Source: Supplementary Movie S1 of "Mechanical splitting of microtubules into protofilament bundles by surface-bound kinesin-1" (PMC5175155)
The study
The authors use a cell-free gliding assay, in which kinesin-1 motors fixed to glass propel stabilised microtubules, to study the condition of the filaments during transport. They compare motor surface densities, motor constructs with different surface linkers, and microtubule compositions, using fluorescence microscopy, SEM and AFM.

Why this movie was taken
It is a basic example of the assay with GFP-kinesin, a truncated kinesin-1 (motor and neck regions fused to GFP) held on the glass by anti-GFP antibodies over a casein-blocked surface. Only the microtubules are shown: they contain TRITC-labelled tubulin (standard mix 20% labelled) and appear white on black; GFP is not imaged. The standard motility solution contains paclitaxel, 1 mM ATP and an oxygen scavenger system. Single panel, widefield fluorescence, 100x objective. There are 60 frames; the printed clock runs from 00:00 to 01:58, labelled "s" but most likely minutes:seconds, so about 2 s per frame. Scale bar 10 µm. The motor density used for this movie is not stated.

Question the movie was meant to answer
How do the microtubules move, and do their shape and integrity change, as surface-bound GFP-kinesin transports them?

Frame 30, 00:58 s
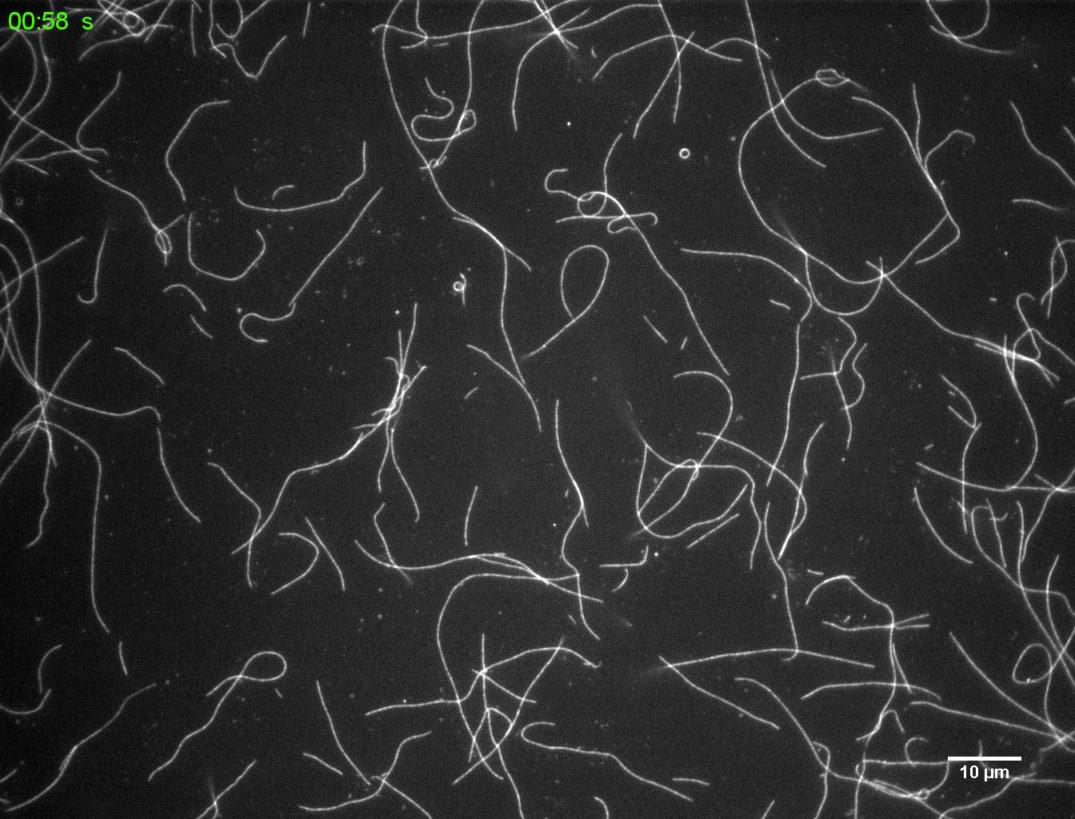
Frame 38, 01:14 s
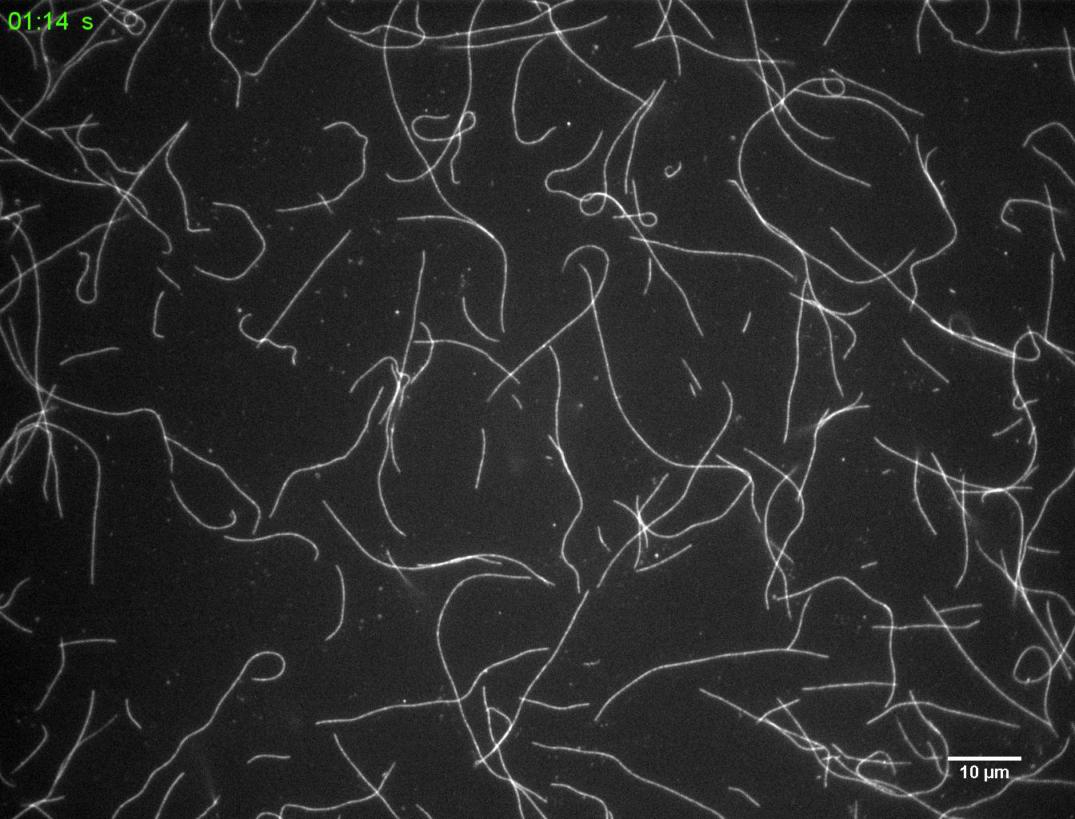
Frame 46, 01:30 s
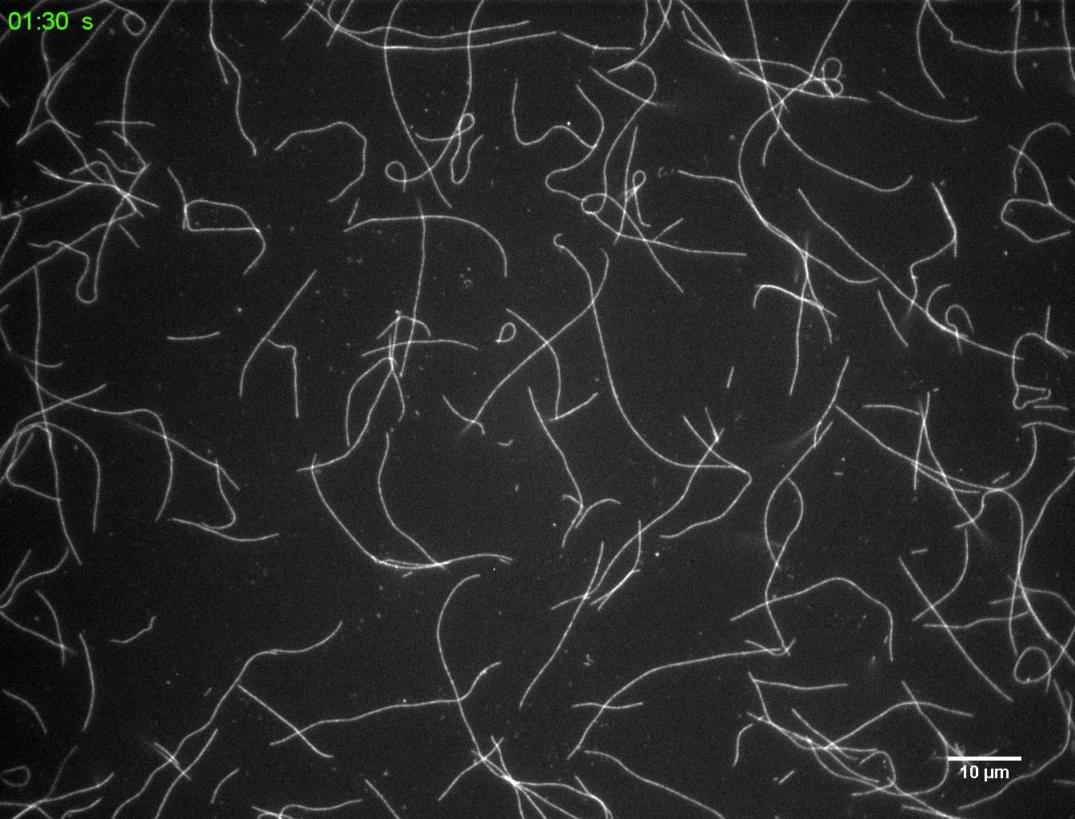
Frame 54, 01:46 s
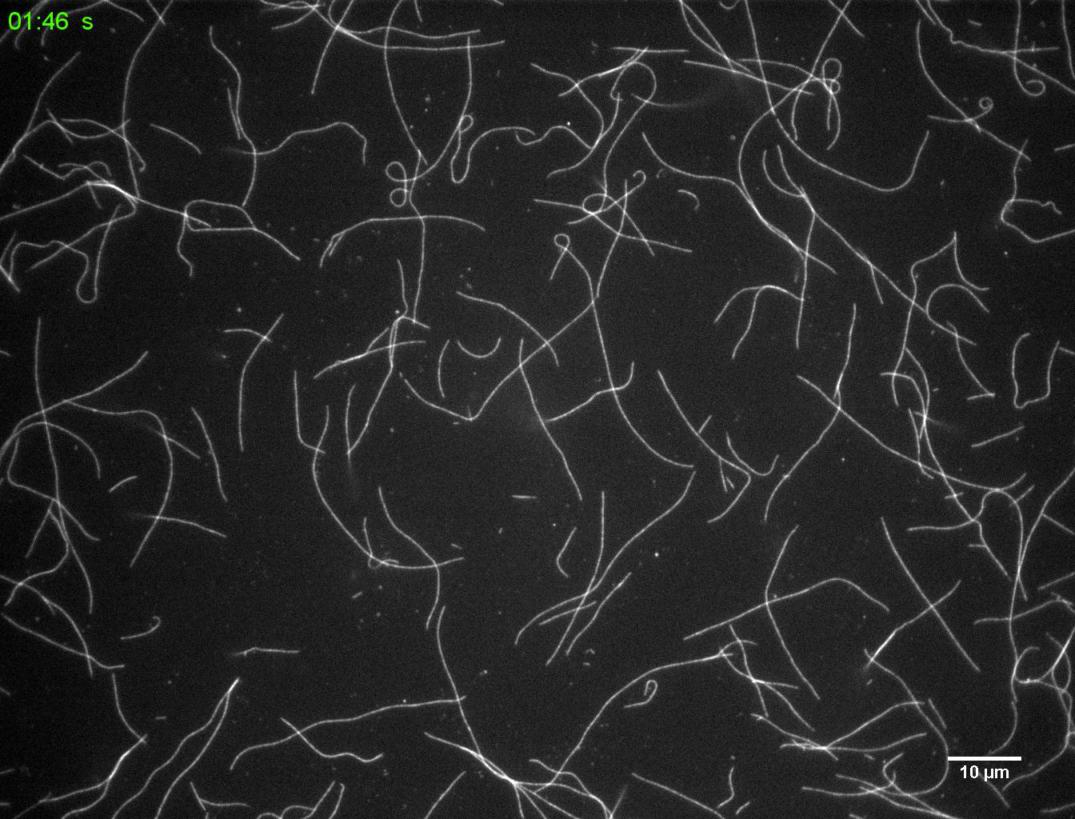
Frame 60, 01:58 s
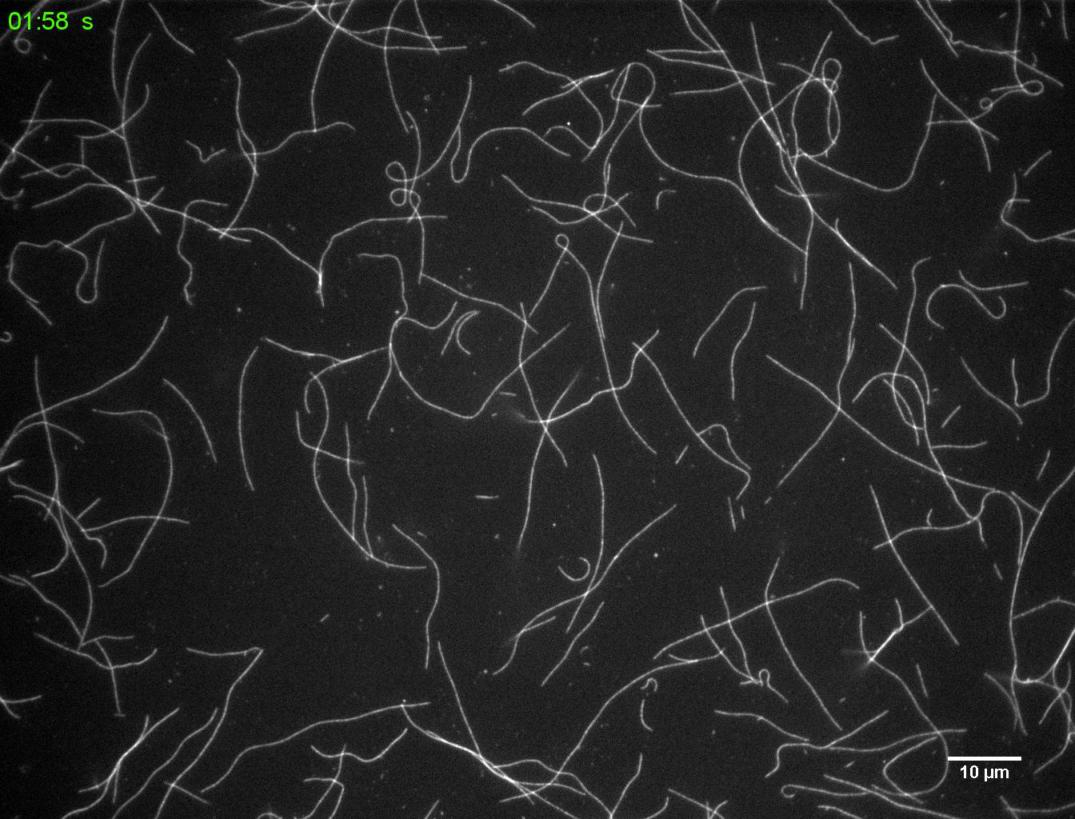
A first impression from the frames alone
A doubled-back microtubule holds its bend for many seconds, then snaps beside it. Seen: a filament lying alone hooks at about 01:40, folds into a closed hairpin (frames 53-56), pushes a free tip out past the bend (frame 58), then is a rod and a separate small arch by frame 60. It was isolated, so overlapping filaments do not explain it. Inference: bending alone did not break it at once. Failure came when motors pulled the front part away from the bend, or after damage built up there. This is transverse breakage, a different failure from lengthwise splitting, and the delay hints at progressive lattice damage.

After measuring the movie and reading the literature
Two gliding microtubules break leaving hairpin bends
Two microtubules pushed along a motor-coated surface threaded a very tight hairpin and snapped straight across as they left it, but about thirty other tight bends in the same movie, some just as tight, stayed whole, so sharp bending alone does not decide when a filament breaks.

The event is real. A microtubule about 9 µm long curls its tip in frames 51-52, doubles back into a hairpin, touches its own tail, and by frame 59 is two pieces. The gap is near background where the line was bright one frame before. Length is conserved apart from the gap, and the pieces are as bright as a neighbouring microtubule. No second filament entered, and this is not the half-intensity lengthwise splitting the paper is about.

The first reader's mechanics need correcting. The hairpin stays still on the glass while the filament runs through it at 0.46 µm/s, near the paper's usual gliding speed. No piece of lattice was bent for the whole 14 s. The spot that broke was inside for about 7 s and failed at the exit. "Held, then snapped" is therefore not evidence that damage built up in one place.

It happens again. At the right edge of the movie another filament folds in frames 41-43 and parts on the exit side of its hairpin in frame 46. Both bends reach 1.7-1.9 per µm.

The count against a simple story is large. A search of the whole movie found about 33 readable tight bends; 2 broke clearly, one more is ambiguous, and the rest did not, including several of similar measured curvature. Most bent filaments simply pass through. A published law for pinned microtubules would predict tens of times more breaks (my arithmetic), so it does not describe these filaments. That same 2022 study says that high curvature alone rarely breaks an unpinned filament, with 5 of 116 breaks unpinned. This movie agrees.

What is seen: two transverse breaks at hairpin exits. What is inferred: that bending helped. What is untested: why these two and not the others. A weak spot in the lattice, light damage, time spent bent, or extra pull by motors ahead of the bend could each decide it, and 2 s frames cannot separate them. Breaks in straight filaments were not counted.

The source mentions breakage into two shorter microtubules only as background, blaming photodamage or inactive motors, and shows neither event in the text or figures opened. The other three movies, small crops, showed no clear equivalent.

I rate this a new case of a known kind. The exit-side position, 2 of 2, is the only part I did not find in print, and it is a lead rather than a result.

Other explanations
1. Bend plus a weak point (annealing joint, lattice defect) or photodamage: about 45% that this contributed. For: only 2 of about 33 bends broke, so something besides curvature matters; illumination is repeated (background median 50 to 32) and both breaks come late (frames 46 and 59); the source cites photodamage. Against: both breaks are at hairpin exits. Not separable here.
2. Progressive damage while bent (stage-one idea): about 10%. For: about 7 s in the bend; in both events rupture is at the exit, where lattice has been bent longest. Against: many bends let whole filaments through; the delay from folding is not the exposure of the broken spot. A dip to 0.78-0.83 at 4.9-5.3 µm in frame 58 is just before the gap, but dips of 0.76-0.8 occur in frame 56 too.
3. Motor tension at the exit: about 25% that it matters. For: 2 of 2 at the exit. Against: n = 2, confounded with rival 2 and 2 s sampling.
4. Self-collision: under 5%; the crossing in frames 55-57 is about 2 µm from the break.
5. Protofilament splitting or frayed tip: under 5% for the break. Tip 0-1 µm is dimmer in frames 49-51 (5.9-6.5 against medians 7.6-8.1), so a frayed tip may have started the turn; but tip 0-1 µm is again low in 57-60, so it may be end blur. Brightness was not measured for the second event.
6. Second filament or defocus: excluded for the first event.

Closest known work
PMC9719553 (Tsitkov 2022, opened) is nearest: taxol MTs on kinesin-1, frames every 2 s, 116 breaks, 111 pinned and 5 smoothly gliding; rate rises with curvature; mean breaking curvature 1.7 ± 1.2 /µm; states that high curvature alone rarely leads to breaking. Same: assay, transverse break, curvature range, and survival of most unpinned bends. What is left as new: two filaments that appear unpinned break at the exit of a stationary hairpin, on short-linked GFP-kinesin.
PMC13159159 (passages opened): GFP-kinesin via anti-GFP; pinned, buckling non-taxol MTs break at high curvature; a looping MT breaks in a cell.
PMC5175155 (source, opened): breakage as background.
PMC5522458, PMC7611741, PMC6053307: abstracts only.

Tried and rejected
First looked at the wrong hooked filament. Second filament, defocus, half-intensity lattice: excluded for event 1. Dim precursor at the break: not reliable. Wide loops threaded unbroken. S4 frames 12-13 gap looks like two overlapping MTs parting. First denominator script returned nothing and was rerun. The bend survey needs at least 4 frames per site and misses bends in crowds, so 2 of about 33 is a rough fraction, not a rate; one site beside the clock (26,50) was not viewed. My earlier use of the pinned-filament law as quantitative support is withdrawn. No repeated frames: inter-frame differences fall smoothly 6.06 to 5.18.

